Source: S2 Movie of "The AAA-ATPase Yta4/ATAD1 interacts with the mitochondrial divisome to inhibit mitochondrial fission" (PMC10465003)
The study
The authors use the fission yeast Schizosaccharomyces pombe to ask whether Yta4 has a role in mitochondrial shape and dynamics. Yta4 is an AAA-ATPase, the counterpart of budding yeast Msp1 and human ATAD1, which are known for clearing mistargeted tail-anchored proteins from the mitochondrial outer membrane.

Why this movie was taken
It is one of three live-cell movies comparing wild-type cells, cells lacking the yta4 gene (yta4Δ), and yta4Δ cells given back Yta4-13Myc. This one shows yta4Δ, with no drug treatment. Mitochondria are marked by Sdh2-mCherry, described as a mitochondrial matrix protein and shown here in greyscale. Single panel. Each frame is a maximum projection from a spinning-disk confocal microscope (stacks of 11 planes), taken every 0.5 min; 21 frames cover 10 min. The printed clock appears partly cut off at the left edge, so the last frame seems to read 0.0 min. No scale bar is visible in the frames shown.

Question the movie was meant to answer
How are the mitochondria arranged in a cell without Yta4, and do they divide, fuse or otherwise change over time?

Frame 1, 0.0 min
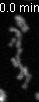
A fission yeast cell keeps its mitochondria as tubules running along its length, tethered to microtubules partly through Mmb1, which other work shows also restrains their division. Tubule number reflects a balance: the dynamin-related GTPase Dnm1, recruited to the outer membrane with Fis1 and its adaptors, constricts and cuts tubules, while fusion GTPases on the outer and inner membranes rejoin them. Yta4 is an outer-membrane AAA-ATPase that extracts misplaced tail-anchored proteins in its known role. Fis1 is itself tail-anchored, so Yta4 could plausibly influence the fission machinery; deleting yta4 tests whether that balance shifts. Sdh2-mCherry, a complex II subunit facing the matrix, reports the mitochondrial interior, so a lasting gap suggests separated compartments, although a very thin bridge could escape detection.

At the start, this yta4Δ cell holds several mitochondria of unequal size. One long, branched tubule spans much of the presumed cell axis, while a broad mass lies apart near one end and a short piece sits beside the tubule. A stubby rod nearer the other end touches the tubule in projection and may be either a branch or a neighbour. The broad mass is mottled, probably because several tubules are folded or overlap there. A single frame cannot show whether these pieces arose by recent division.

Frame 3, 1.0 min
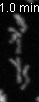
The yta4Δ cell has probably divided its main mitochondrion. The long tubule was still continuous at 0.5 min, though thin and kinked near mid-cell, and by 1.0 min the Sdh2-mCherry signal is interrupted there, leaving two ends facing each other along the same line. Breakage at a narrowed site within one 30 s interval fits Dnm1-driven scission, although Dnm1 is not labelled and a gap seen in only one frame could still hide a thin bridge.

A wavy tubule near the cell end had already come apart from the long one by 0.5 min. This is less certain as a division: its bright contact at the start may have been overlap, so my earlier "one branched tubule" may have counted two mitochondria as one. The stubby rod has stayed joined to the lower half, which favours a true branch. The short side piece pinched into two beads at 0.5 min but is one piece again by 1.0 min, so a constriction here need not end in division. It now meets the upper half, by fusion or just by crossing it.

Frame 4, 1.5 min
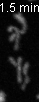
The break in the main mitochondrion now looks like a real division. The two facing ends have moved further apart and no Sdh2-mCherry signal bridges them, which weakens the hidden-thin-bridge alternative. Most of the widening comes from the upper half drawing back while the lower half's end stays nearly in place, probably because tension or a tether on the upper piece was released once the tubule was cut.

Fusion may be starting elsewhere in this yta4Δ cell. The broad mass near the cell end has rearranged into a hooked tubule whose thinner tip now meets the side of the upper half, closing the gap seen 30 s ago. Faint signal at the junction fits either early fusion or mere contact; matrix continuity would need to persist as the two move. The short side piece now shows a darker seam against the upper half, so its earlier meeting was more likely contact than fusion.

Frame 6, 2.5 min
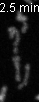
The yta4Δ mitochondria are touching and parting without clearly fusing. The hooked tubule near the cell end still abutted the upper half at 2.0 min but has swung clear by 2.5 min, leaving a dark gap, so the fusion I suggested was probably only contact. That tubule now steps down from its broad mass to a short tail, but the signal at the step is about as bright as the tail itself, which fits stacked tubules thinning to a single one better than a constriction.

The upper half has lengthened back toward its former partner, nearly closing the gap, but a faint dark line still separates their Sdh2-mCherry signals. This return within 30 s weakens my one-way tension-release explanation; microtubule-linked movement or flexing of the tubule is possible. A new narrowing near its tip sets off a small bead, perhaps from thinning as it stretched or from early Dnm1 constriction. The lower half's stubby branch has folded against its stem, and the short side piece now overlaps the upper half's bent end. Toward the other cell end, the wavy tubule has straightened and turned its outer end in toward the lower half's base, with a clear gap still between them.

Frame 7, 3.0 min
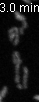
The yta4Δ cell's mid-cell break has reopened, but at a different place. It now lies about where the upper half narrowed above its bead at 2.5 min, while the lower half reaches further toward the cell middle. The bead may therefore have been cut off by a second Dnm1-type scission and picked up by the lower half, through fusion or simple overlap. Alternatively, the upper half retracted with its bead while the lower half extended; 30 s sampling cannot separate these. The upper half has folded into a compact loop beside or including the short side piece.

The hooked tubule's tail again lies beside the upper half, with a dim seam favouring contact over fusion.

At the other cell end, two separate mitochondria are meeting. The wavy tubule's inturned tip now bridges to the base of the lower half, closing the gap seen at 2.5 min and making the start of a U. The tip is set off by dim waists from the lower half on one side and from its own arm on the other, so this may be end-to-end contact before fusion, or only two ends pressed together.

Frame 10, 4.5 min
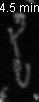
The yta4Δ mitochondria are now rejoining, or at least making contact, more than dividing. At the lower bend, the formerly separate wavy tubule and lower half have become one nearly smooth U. A dim waist still marks their meeting place at 3.5 and 4.0 min, but by 4.5 min the Sdh2-mCherry signal there is almost as bright as the tubule on either side. A seam that fills in while the U bends is the best fusion candidate so far, although matrix exchange itself is not measured.

The upper half opens out from its compact loop between 3.5 and 4.0 min and extends as a thin, straight tubule toward mid-cell. The hooked tubule's tail reaches its side by 4.0 min, and by 4.5 min the two form a Y with unbroken signal. This shifts my "contact over fusion" reading, though the connection must outlast movement. The Y's short arm may be the former side piece, aligned with or joined to the upper half.

The mid-cell gap closes only between 4.0 and 4.5 min, as the upper half advances and the lower half's end draws back and broadens into what is probably a small fold. The abrupt change in width there suggests end-to-end contact, with fusion unproven.

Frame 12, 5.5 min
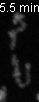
The yta4Δ cell has probably divided its mitochondrion again, at a new place. At 5.0 min the upper half ran unbroken past mid-cell to meet the lower half at a small sideways step; by 5.5 min a clear gap lies well above that step, within what had been continuous tubule. The piece below the gap stays in line with the lower half, and together with the shortened upper half it roughly accounts for the tubule's earlier length. That favours Dnm1-type scission passing a segment to the lower half over simple retraction, and makes the similar bead transfer suggested at 3.0 min more plausible. The remaining step leaves open whether that segment has fused or merely abuts.

The Y junction has kept its connection for a minute while its arms bent, which strengthens fusion, although signal there is dim and lasting adhesion could look similar. The lower bend remains one U-shaped tubule, its former fold now reduced to a side bulge.

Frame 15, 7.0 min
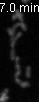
The yta4Δ cell has divided its U-shaped mitochondrion. The U narrows within its free arm at 6.0 min, stays dimly joined at 6.5 min, and by 7.0 min a wide gap isolates a short rod. The cut falls within the former wavy tubule, not at the place where that tubule joined the lower half, which stays connected. Constriction before separation fits Dnm1-type scission, though Dnm1 is unseen. Near the cell end, the hooked tubule's link to its broad mass thins at 6.0 and 6.5 min to about half the hooked tubule's brightness, then brightens slightly by 7.0 min; this is a narrow neck or a narrow gap, not yet a clear division.

The mid-cell gap persists until 6.5 min, then closes. The segment I had assigned to the lower half now lines up with the upper half, joined at a narrow waist, while the lower half's tip lies beside it. It probably only abutted the lower half, although upper-half extension is possible.

The Y has also rearranged: its long arm now seems to arise from the short arm, and a new stub projects from the stem. The long arm may have detached at a narrowing seen at 6.5 min and swung across, which weakens stable fusion.

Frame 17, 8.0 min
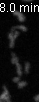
The yta4Δ cell is now fragmenting its lower mitochondrion. The former U was still continuous at 7.0 min, but by 7.5 min its stem has parted from a small bead at the bend, and a dim seam sets the bead off from the basal piece. Both breaks remain narrow at 8.0 min, so thin bridges are possible, but two nearby cuts would fit Dnm1-type scission. They lie near where the lower half and the wavy tubule had joined at 3.0–4.0 min, so the joint may be coming apart again: either a fresh division close to a fusion site, or ends that adhered without lasting fusion. The short rod stays isolated, supporting its earlier separation.

At mid-cell, the narrow waist gives way by 7.5 min and stays open. The freed segment lies alongside the lower half's tip, then merges with it in projection by 8.0 min, through fusion or overlap.

Near the cell end, the broad mass is still linked to the hooked tubule at 7.5 min, then a clear dark gap opens by 8.0 min. This is their first certain separation after the thinning at 6.0–6.5 min, by scission of a neck or by release of a contact. The hooked tubule keeps only a dim connection to the Y.

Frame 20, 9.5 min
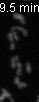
The yta4Δ cell keeps rearranging its mitochondria, with one likely reconnection and one possible new cut. The Y's stem is nearly uniform at 8.0 min, dims slightly at 8.5 min and narrows at 9.0 and 9.5 min, when signal at the waist is about half that of the stem and a small end piece is set off below it. Progressive narrowing fits an early Dnm1-type scission, but the waist is not empty, so division is unproven. The stub on the Y's stem has lost its base by 9.0 min and hangs beside the stem across a dark seam, so that junction was probably not a stable fusion.

At the lower bend, the bead and basal piece share continuous signal from 8.5 min onward while changing shape. They have either fused or were never fully divided, so my second cut at 8.0 min is doubtful; the narrow break from the stem remains.

The freed mid-cell segment now resolves as a strand beside the lower half, favouring overlap, though they may connect at their upper ends. The broad mass nears the hooked tubule at 8.5 min, then withdraws without fusing.

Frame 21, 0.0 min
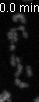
The yta4Δ cell ends the sequence at 10.0 min (the clock's first digit is cut off) with its mitochondria in more separate pieces than at the start, so division has outpaced lasting fusion here. The end piece of the Y's stem has rounded into a bead, but the waist above it still holds about half the bead's signal, so a thin bridge is as likely as a finished scission. The short rod remains isolated.

At mid-cell, a dark seam now runs between the freed strand and the lower half's tip, weakening the upper-end connection I suggested. The tip itself narrows into a small knob. The lower half's other end has swung back toward the basal piece and nearly touches it, without clear fusion. The hooked tubule has dim constrictions, but no proven cut.

Loss of Yta4 might leave Fis1–Dnm1 fission less restrained, but attributing this fragmentation to it requires the wild-type and rescued cells.

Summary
Fission yeast mitochondria are tubules whose number reflects a balance between Dnm1-driven scission and GTPase-driven fusion, while microtubule tethers help position them. Sdh2-mCherry reports only the matrix, so cutting and joining are inferred from its continuity. This yta4Δ cell began with a long tubule, a broad mass near one end and a short side piece. A wavy tubule came away from the long one by 0.5 min, and the long tubule divided near mid-cell by 1.0 min; that region then opened and closed repeatedly. Between 3.0 and 4.5 min the wavy tubule met the lower half end to end and became one smooth U, while the hooked tubule and upper half formed a Y. Connection peaked around 4.5–5.0 min, when the halves also touched. Division then prevailed: a new mid-cell gap opened at 5.5 min, a short rod separated from the U by 7.0 min, the U's stem opened a narrow break near its former joint by 7.5 min, and the broad mass clearly parted from the hooked tubule by 8.0 min. The Y's stem narrowed from 8.5 min without a proven cut. By 10.0 min the mitochondria lay in more pieces than at the start.

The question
The movie answers partly. Mitochondria in this yta4Δ cell are unequal tubules and fragments along the cell axis, and they change within 30 s. Division is well supported: the first cut widens at 1.0–1.5 min, and the U's arm narrows at 6.0 min before the rod separates by 7.0 min and stays apart. Fusion is less certain. The best case is the U, whose joint filled in and held from 4.5 to 6.5 min; the Y rearranged later, and overlap in projection can mimic joining. Judged at half of tubule brightness, the largest continuous piece holds about 76% of the marked area at the start, all of it at 4.5–5.0 min and about 40% at the end. In the companion movies of one cell each, the wild-type cell keeps at least 85% in one piece, although its parallel tubules blur together, and the rescued cell falls to about half before rejoining. The yta4Δ cell thus ends more fragmented, but division is not unique to it, and three cells cannot show that losing Yta4 caused the difference, or that Dnm1 acted.

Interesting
1. The U's stem broke by 7.5 min close to where the lower half and wavy tubule had joined at 3.0–4.0 min. Fusion and division may share a site, perhaps an ER contact, or the ends may have adhered without lasting fusion. Confidence is low to moderate because the tubule moves. Imaging Dnm1-GFP with ER and matrix markers would test this, as would repeating it in dnm1Δ yta4Δ cells.

2. The link between the broad mass and hooked tubule thinned at 6.0–6.5 min, brightened slightly at 7.0–7.5 min, opened fully at 8.0 min and nearly closed at 8.5 min without lasting reconnection. It may be a neck that relaxed before scission, or repeated contact without fusion. The 8.0 min gap is clear; what the earlier thinning was is uncertain. Photoactivating a matrix protein in one piece would reveal content exchange.

3. Most lasting separations came after 5 min, yet Sdh2-mCherry lost most of its brightness before then: the cell's signal fell by nearly 40% by 5.5 min and then stayed almost level. Continued dimming therefore does not explain the later gaps, although lower signal still makes thin bridges harder to see. The early loss is probably mostly bleaching; delayed light damage promoting division is a guess. More matched wild-type and rescued cells, lower light doses and an outer-membrane marker would test it.

